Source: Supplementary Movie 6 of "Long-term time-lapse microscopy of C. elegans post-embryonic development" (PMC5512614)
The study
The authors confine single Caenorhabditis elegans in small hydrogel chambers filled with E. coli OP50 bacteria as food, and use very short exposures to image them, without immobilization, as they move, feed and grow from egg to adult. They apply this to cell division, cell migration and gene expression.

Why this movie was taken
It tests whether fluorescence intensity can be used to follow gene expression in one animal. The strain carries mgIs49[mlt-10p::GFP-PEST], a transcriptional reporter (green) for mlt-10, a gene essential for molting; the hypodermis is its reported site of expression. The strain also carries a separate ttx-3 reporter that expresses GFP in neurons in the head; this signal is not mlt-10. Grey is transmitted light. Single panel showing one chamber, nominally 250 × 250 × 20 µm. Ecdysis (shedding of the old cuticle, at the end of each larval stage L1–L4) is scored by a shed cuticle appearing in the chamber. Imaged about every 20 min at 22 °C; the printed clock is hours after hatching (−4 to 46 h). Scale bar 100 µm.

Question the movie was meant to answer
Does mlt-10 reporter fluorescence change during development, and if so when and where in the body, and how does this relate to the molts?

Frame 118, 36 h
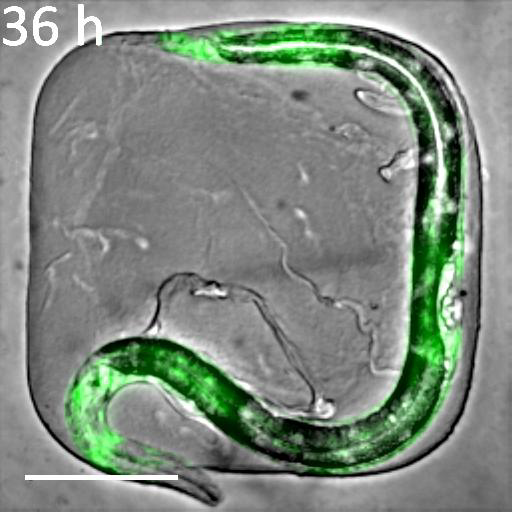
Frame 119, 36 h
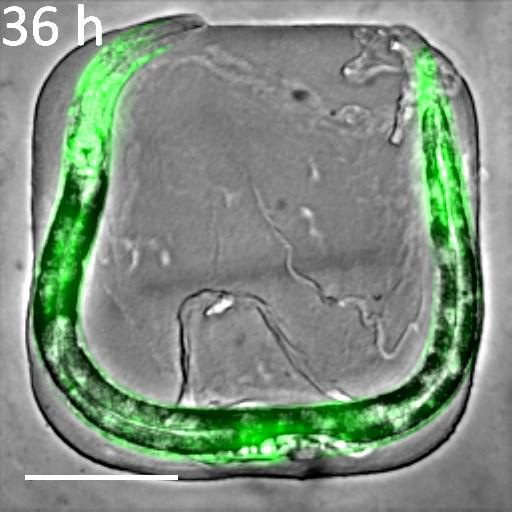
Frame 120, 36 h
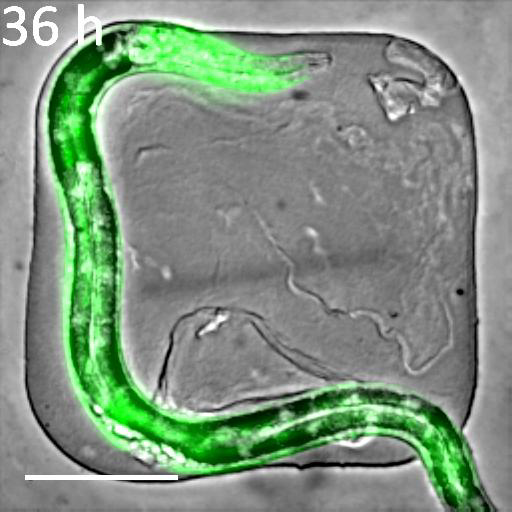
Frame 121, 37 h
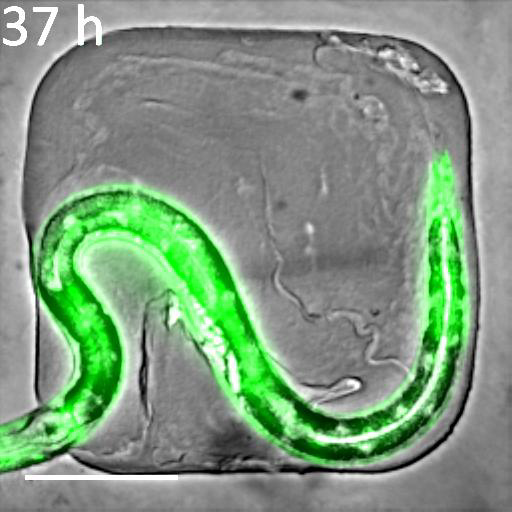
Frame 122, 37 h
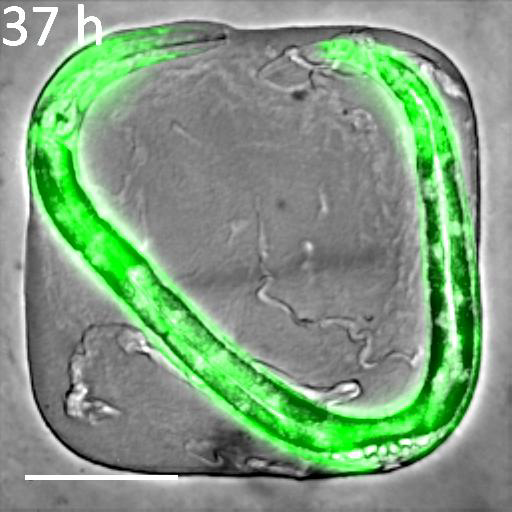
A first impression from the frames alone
The fourth pulse peaks and falls well before ecdysis, unlike the first three. In L1-L3 the animal is still bright close to ecdysis. In L4 onset is about 6 h before the new cuticle appears, the maximum is late in the 38 h mark and signal is down by about 40% just before shedding near 41 h. Onset spacing remains about 9 h while the ecdysis interval lengthens to about 11 h. This suggests that promoter timing and shedding can be separated, perhaps because building the adult cuticle takes longer. Chamber confinement of a worm much longer than the chamber is wide could also delay escape from the cuticle.

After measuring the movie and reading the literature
Last molt reporter peaks earlier before cuticle shedding
In one worm, the glow of a molting-gene reporter peaked about 2.7 hours before the old skin came off in the last molt but under an hour before in the first three, although by the time of shedding its half-way fall was nearly the same as in the third molt.

First, what could not be tested: this is one worm, there is no second mlt-10 movie, and L4 timing in the other 14 animals of Fig. 4c is not marked. Cause is therefore open.

mlt-10 comes on in the skin around each molt. In this worm (1 of 1) the last pulse peaks further ahead of shedding than in the three earlier molts. Free cuticles appear in frames 49, 73, 100 and 134 and the signal peaks in frames 47, 71, 98 and 126: 0.7 h three times, then 2.7 h. L3 is a plateau, so the contrast is softer by centroid (3.3, 3.7, 4.3, 7.4 frames), but it keeps its direction.

The word 'falls' needs narrowing. The signal left at shedding declines steadily over the four molts (0.84, 0.79, 0.60, 0.39), and the half-way fall comes 2, 4, 1 and 0 frames after shedding; the 10% fall comes 6, 6, 4 and 4 frames after. L4 therefore differs from L3 mainly in peaking early and being broad, hardly in when it ends.

The spacing argument fails. The printed clock steps every three frames throughout. Fig. 4b,c, probably the same worm, puts the L4 events about 3 h later and has gaps between points. Read there, onset and ecdysis intervals both lengthen, to about 11 and 14 h. That speaks against a promoter rhythm separating from shedding. The lag itself survives, at about 2.3 h.

The likeliest account is a stretched last molt. Motion drops 6, 4, 5-6 and 9 frames before shedding. Published M4 is longer than M2 and M3 (2.83 against about 2.2 h) and the last stage and oscillation are extended. Evidence against: the peak is not at a fixed delay from the motion dip (4, 2, 3-4, 1 frames), and the published lengthening is too small to explain the whole lag. A slow escape may add to it, although larger chambers do not give earlier L4 ecdysis. Adult cuticle building is untested.

The paper states only the L3 lag (1.1 h), yet Fig. 4c draws the L4 ecdysis line well down the decline. wrt-2 in Fig. 4g does not clearly repeat it. The result is thus plotted, unremarked, and ordinary until more animals are scored.

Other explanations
1. Slow physical escape in a tight chamber, about 20%. For: L4 worm lies along the walls, frames 124-133. Against: L4 ecdysis in 290 um chambers is not earlier, by eye slightly later and broader, but that figure has no reporter.
2. Ordinary molt-to-molt scatter plus a noisy peak estimate (L3 plateau, focus spikes, n = 1), about 15%. For: graded signal at shedding and near-equal 50% and 10% falls in L3 and L4. Against: the authors' own total trace has the L4 ecdysis line well down the decline.
3. Late detection of the cuticle among debris, about 7%. Against: no new mass at frame 133 and a large one at 134.
4. Clipping, focus or dropped time points, about 3% for the lag. The visible gaps in Fig. 4 lie before the L4 peak, so they do not create it; they do remove the spacing claim.
5. Promoter timing truly separable from shedding: no test here; both intervals lengthen together in Fig. 4c, which is against it.

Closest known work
Nearest: PMC5512614 (source, opened): same trace in Fig. 4c. Left as new: only that the L4 lag is larger than the L1-L3 ones, in one animal, and that the movie clock counts frames. PMC7370751, Meeuse 2020 (opened in passages; figures not viewable): single worms in microchambers, oscillating GFP-PEST reporters, phase at molt entry and exit per stage, longer last stage and last period; no mlt-10 peak-to-ecdysis lag in what I read, but its Fig. 3E may contain an equivalent. PMC9047341 (opened in passages): molt durations in 103 larvae, M4 longest; no reporter pulse. PMC9377799 (opened in passages): L4 lethargus prolonged by nhr-23 RNAi and L4-to-adult molt earlier in let-7 mutants; no mlt-10 pulse timing in what I read.

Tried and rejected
'Peak at a fixed delay after quiescence': rejected, delays are 4, 2, 3-4, 1 frames. Saturation as the cause of the early peak: rejected, total and saturated area both peak at frame 126. L2 automatic onset at frame 53: tail of the L1 pulse. Movie clock as real time: rejected (a check against 19-26). wrt-2 as a repeat: ambiguous. Movie 1 motion as a lethargus replicate: not scorable.

